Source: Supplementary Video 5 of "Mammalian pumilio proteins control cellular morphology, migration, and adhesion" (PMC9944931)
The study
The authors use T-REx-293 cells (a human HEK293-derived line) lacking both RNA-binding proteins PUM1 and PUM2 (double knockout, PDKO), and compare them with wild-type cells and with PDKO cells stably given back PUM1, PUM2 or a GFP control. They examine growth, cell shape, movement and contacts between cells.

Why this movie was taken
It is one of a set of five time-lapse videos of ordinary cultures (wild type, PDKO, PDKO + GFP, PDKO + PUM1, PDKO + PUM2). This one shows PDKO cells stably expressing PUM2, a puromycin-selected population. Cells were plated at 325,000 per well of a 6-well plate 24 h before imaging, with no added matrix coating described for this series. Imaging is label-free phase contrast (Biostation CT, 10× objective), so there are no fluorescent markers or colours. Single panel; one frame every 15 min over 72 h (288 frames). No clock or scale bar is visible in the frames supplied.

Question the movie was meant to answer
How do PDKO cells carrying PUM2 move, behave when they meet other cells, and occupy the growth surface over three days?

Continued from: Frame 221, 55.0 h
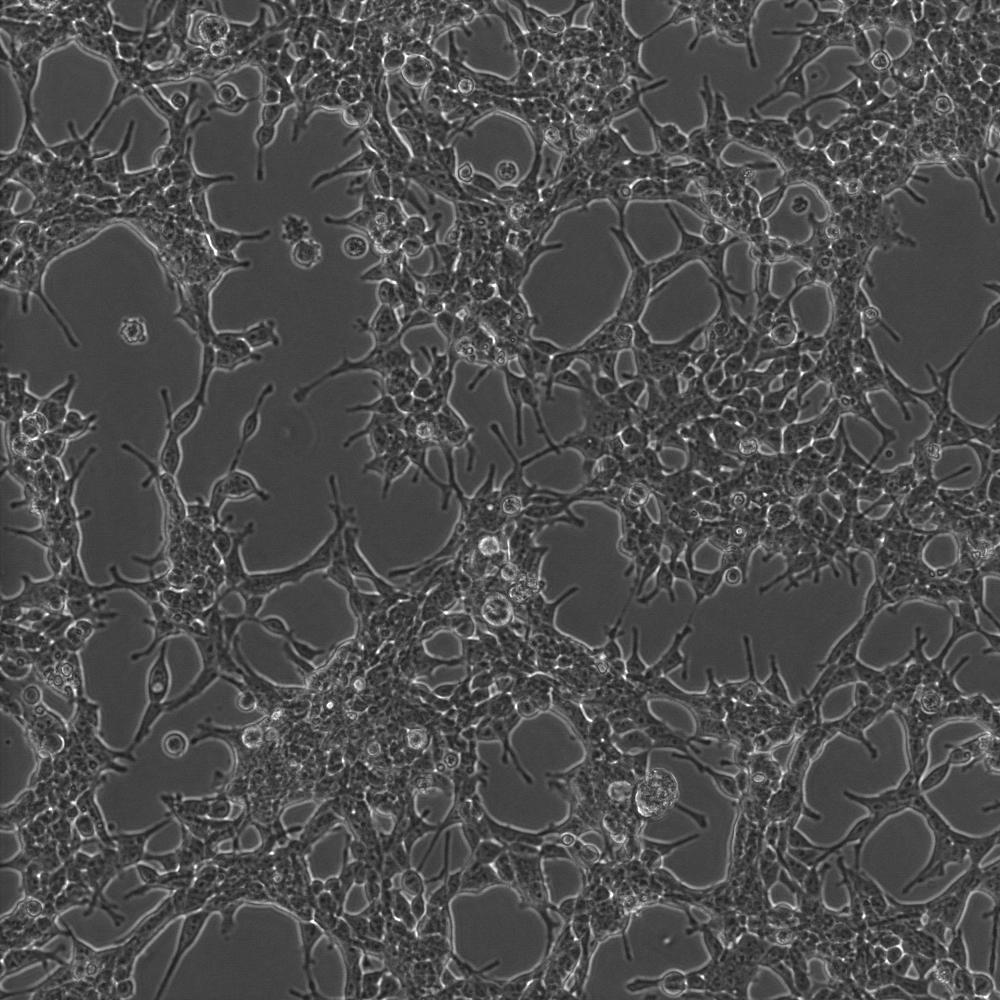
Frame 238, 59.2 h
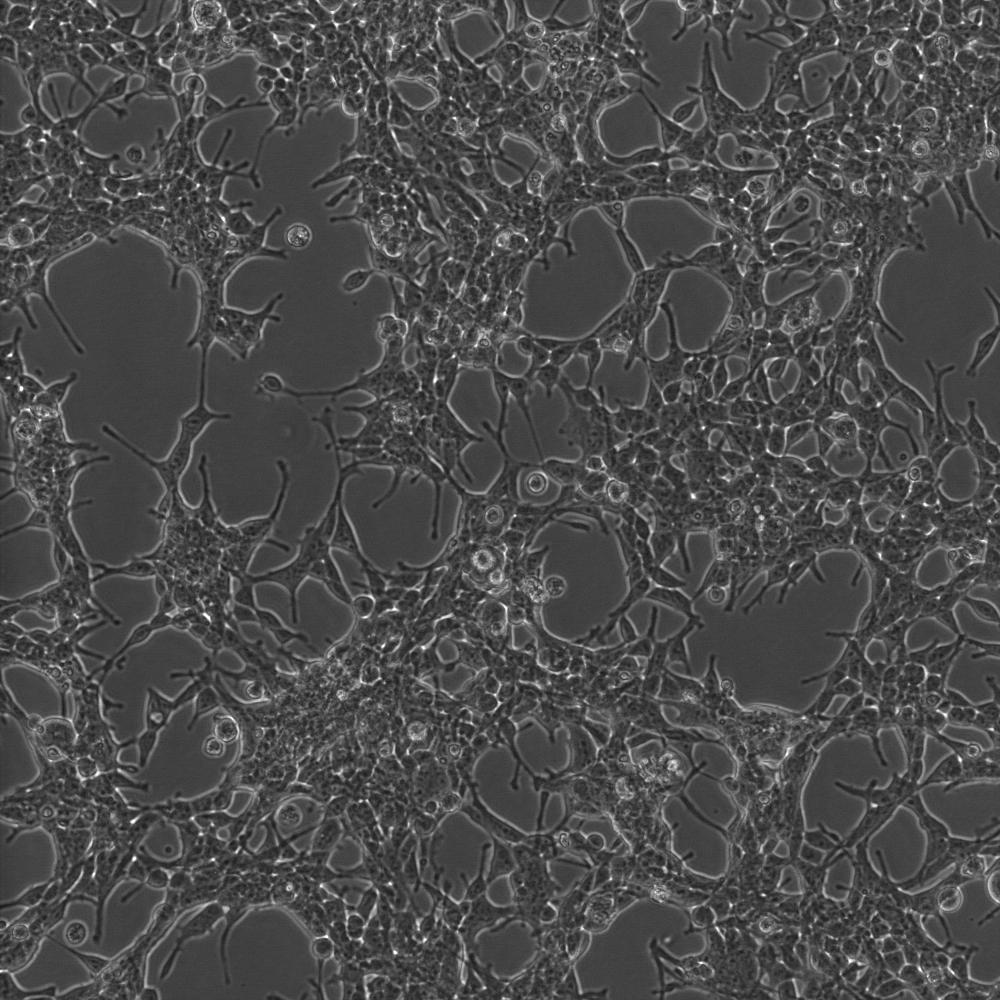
The PUM2-restored cells reinforce the threads I described as failing beneath the central sheet. By about 57 h the left-hand thread region has become a cellular bridge, which broadens and walls off a rounded gap, so narrow links can be rescued. Cells probably migrate along the threads and add junctions and dish adhesions that share the actomyosin load.

Bridging subdivides gaps elsewhere too. The Y-shaped group left of center reaches the network above it by about 57.8 h, and processes crossing the opening below the hub nearly partition it by 59.2 h. On the left, the hanging chain instead stretches to a single thin strand. A spindle cell loses its tether to the neighboring chain by about 56.5 h, rounds and ends at the tip of a process from the opposite network, apparently changing partners.

The granular sphere at the edge of the lower-center patch stays large and rounded to about 57 h, then breaks down into irregular bright lumps by 59.2 h, favoring cell death there, although its patch stays attached. Coverage is denser, about 71–73% of the field, but gaps remain.

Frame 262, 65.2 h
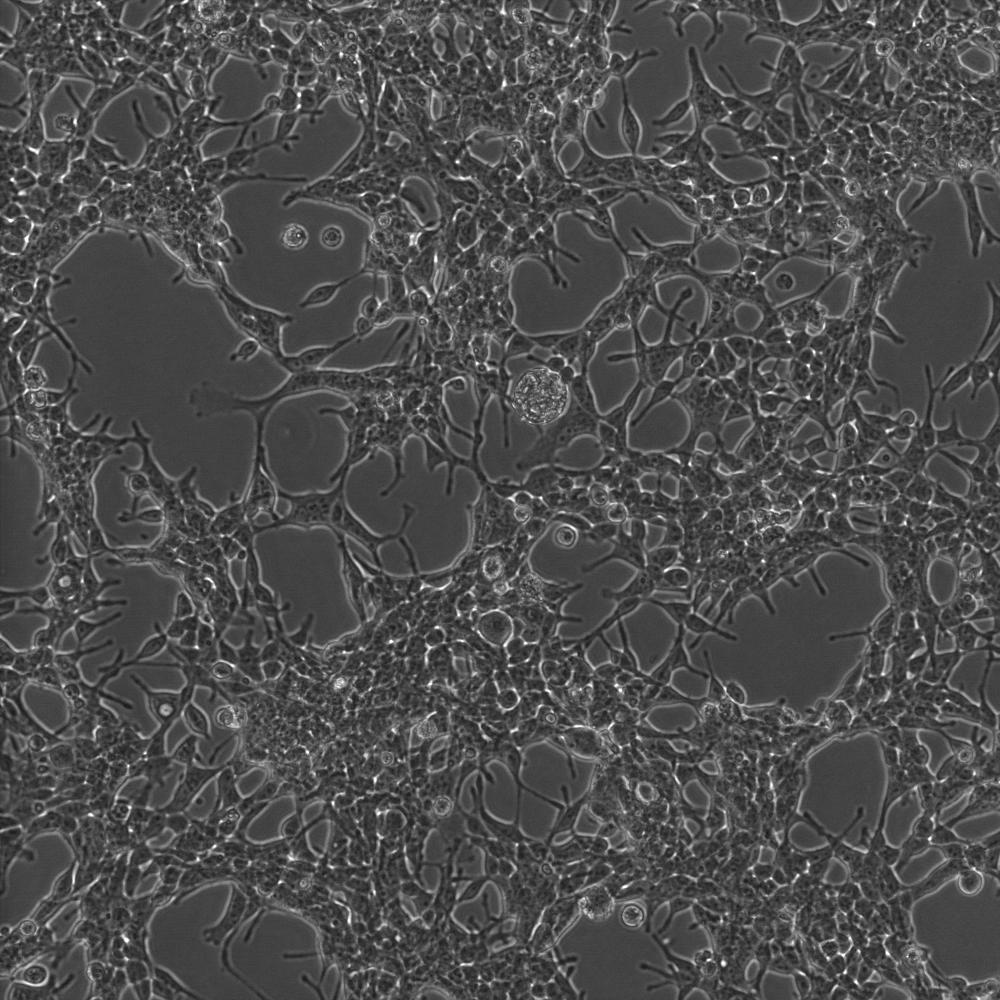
The PUM2-restored cells replace a failed bridge with a new one and fill the smaller gaps, leaving the widest ones open. The left hanging chain snaps by about 60.2 h: its lower cell rounds and draws into the hub, consistent with release of actomyosin tension. The upper remnant stretches toward the central network instead and joins it by 65.2 h. A process from that network spreads a thin, fan-shaped lamella from about 62 h, probably actin-driven, while a strand growing up from the patch below reaches it at about 64–65 h and encloses a rounded gap.

The nearly partitioned opening below the hub is now largely occupied by spindle cells, supporting bridging before filling. Cells also push into the round gap at center, whereas the larger opening to its right persists.

The bright lumps on the lower-center patch clear by about 63 h, as shed dead cells might. The large granular sphere appears only at 65.2 h, so it is probably a floating aggregate rather than local growth.

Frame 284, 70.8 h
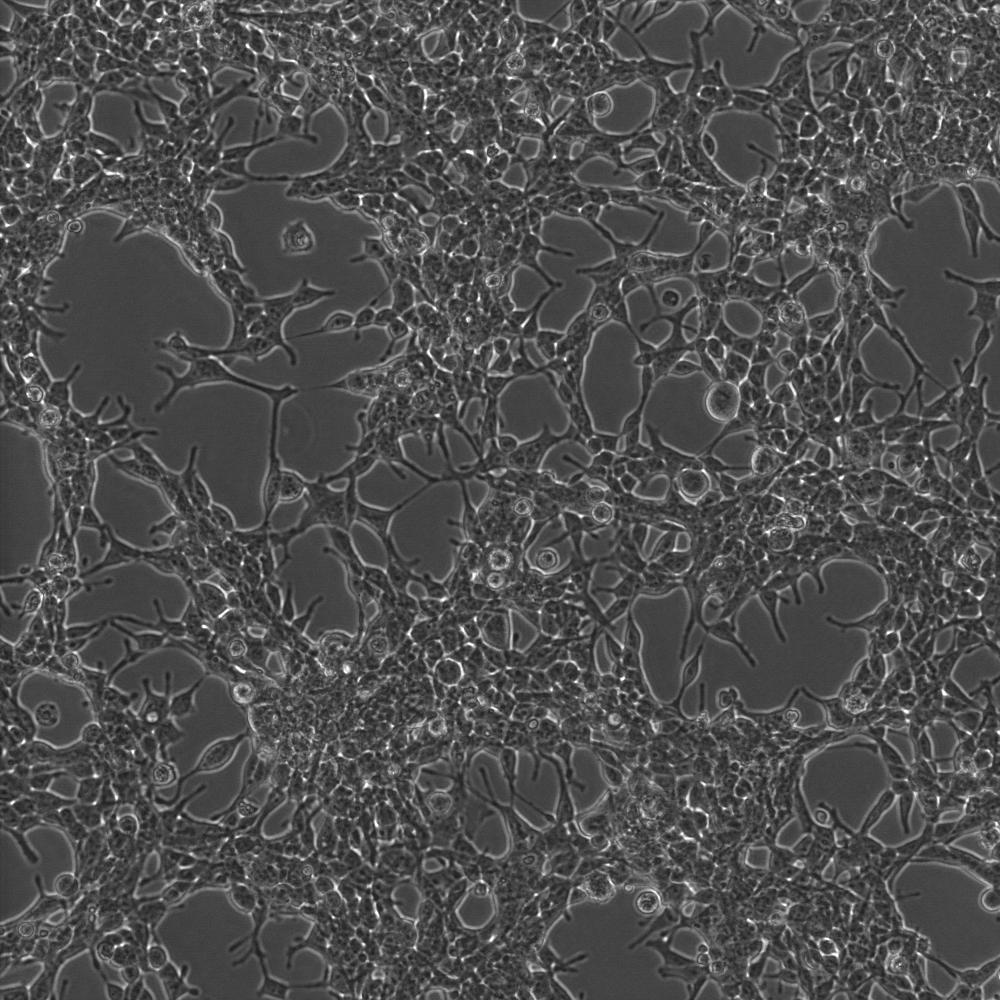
The PUM2-restored cells are still remodelling a dense, perforated mesh rather than sealing it into a sheet: they cover about three quarters of the field, and coverage has stopped rising since about 66 h although many gaps remain. On the left, the new bridge I described fails: its fan-shaped tip draws into a branched process by about 68 h, and its link to the central network is a bare thread by 70.8 h. The strand above it also loses its broad hold there. The downward leg persists, so the cells become a taut T, as expected if actomyosin pull breaks the weakest junction.

Right of centre, struts between small windows give way around 68–69 h and the windows merge into a larger oval gap. The large lower-right opening likewise extends leftward. In the upper-right gap, by contrast, cells bridge across and enclose rounded windows, so bridging does not always lead to filling.

The granular sphere jumps across the field to the lower-center region within 15 min, at 65.5 h, and is gone by 66.2 h, so it was a floating aggregate. A bright, swollen body appears by 68 h and remains, perhaps a fluid-filled bleb or damaged cell. Two loose round cells come together as one granular body without spreading.

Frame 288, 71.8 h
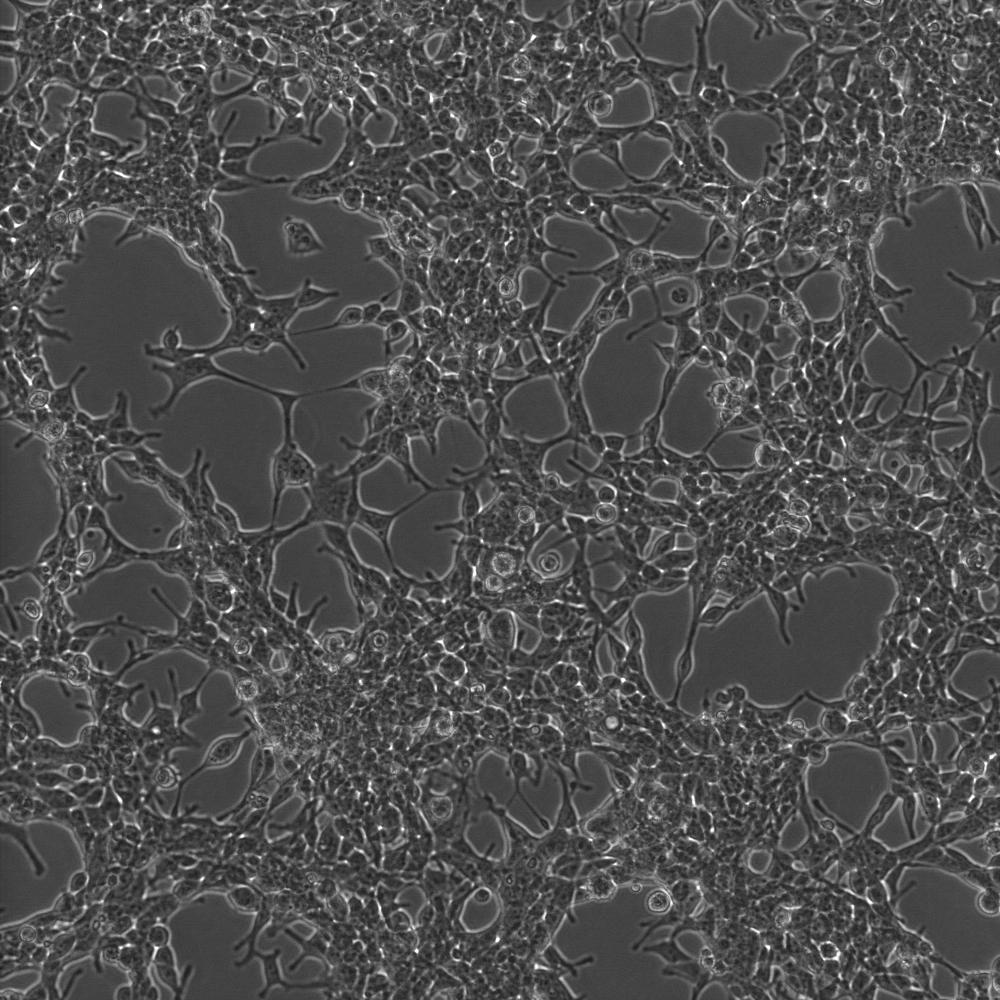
The PUM2-restored cells end the recording still making and breaking bridges. Right of center, the strut capping the oval gap releases between 71.5 and 71.8 h, leaving a free-ended process as the gap opens into the window above. A thin crossing left of center also parts, as expected where actomyosin pull exceeds a narrow junction's hold. Yet cells split an upper gap in two by about 71.2 h, and spindle cells line up into a strut across the lower-right opening. At left, the bare thread of the T survives and the cell on its downward leg shifts toward the junction, so failure is not inevitable.

The bright swollen body becomes lobed at 71.5 h and a cluster of blebs by 71.8 h. This favors a damaged, probably dying cell over the simple fluid-filled bleb I suggested, although blebbing alone cannot prove death. The loose granular body now has a pointed edge, perhaps beginning to attach. Large bare areas remain, so connection still outpaces complete coverage.

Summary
PUM2-restored human cells occupied the dish by joining first and filling later. From other work, PUM2 lowers the output of many mRNAs, so any effect on behaviour is indirect; PUM2 itself is unseen here. At 0 h, round and spindle-shaped cells were scattered singly or in small clusters over about 20% of the field. By 9 h they had gathered into branched groups while coverage rose only to about 24%, so movement and contact probably did most of this. The first clear division of an isolated cell came at 25.5–25.8 h, although divisions inside clusters could be missed. Loose clumps also floated and reattached (13 h). From about 18 h the groups flattened, by 26 h they were linking into a mesh, and by 36 h nearly all covered area was one connected network. Its strands stretched, snapped, recoiled and rejoined throughout, as expected if actomyosin pulls on cadherin junctions and integrin adhesions, although none of these was imaged. Some swollen, rounded groups respread (32, 37–41 h), others stayed swollen, and some cells probably died (31–35 h, 57–59 h). By 55 h, struts were subdividing gaps, and some later filled. Coverage levelled near 76% from about 66 h; at 71.8 h large openings remained and bridges were still breaking.

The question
The movie answers the descriptive question clearly. The cells crawl, extend processes and change shape. When they meet they usually adhere and form strands or patches, yet narrow contacts often part (5–14.8 h). The population goes from sparse (0 h) to clustered (21 h, about 36% covered), meshed (34.8 h, about 50%), and dense but perforated (55–71.8 h, about 70–76%). Division contributes, but most lineages in crowded areas cannot be followed, so growth and migration are not separated, and no speeds were measured. The companion movies help with what PUM2 contributes. By the same coverage measure, wild-type cells end at about 97%, PDKO at 57%, PDKO + GFP at 44% and PDKO + PUM1 at 82%. PDKO and GFP cells stay in compact colonies with wide bare ground. PUM2 therefore goes with partial recovery of surface occupation, somewhat below PUM1 and well below wild type. This is one field per line with slightly different starting densities, and the wild-type and PDKO files hold 432 frames instead of 288; the order is the same when compared near frame 288. Replicates are needed.

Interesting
First, threads can be rescued or lost: those beneath the central sheet became a broad bridge (55–59 h) and a parted process rejoined within an hour (38.5–39.2 h), while the left chain snapped (about 60 h). Junction strength and tension may set the outcome. The behaviour is clear, the mechanism a guess. Laser-cut strands, inhibit myosin with blebbistatin, and image N-cadherin, which HEK293 cells express endogenously (PMC5936767).

Second, whole groups rounded and ballooned, then respread (the right-hand sheet, 33–41 h), but the hub's upper node stayed swollen and the lower-center patch shed a granular sphere (53.8 h). This could mean reversible loss of dish adhesion, with some cells damaged. Recovery of some groups is well supported; individual survival is not. Use a death dye with a paxillin reporter, and compare matrix-coated dishes.

Third, a large cell rounded by 24.8 h, stayed round for about two hours, became lobed and blebbed, reformed one body, then apparently died (24–31.5 h). Another cell showed three or more lobes while dividing (47.8 h). Failed or multipolar division is possible, with low confidence from two cells. As Pumilio targets in other work are enriched for chromosome-segregation genes (PMC4947167), track H2B-labelled nuclei across all five lines and count failed divisions and deaths.

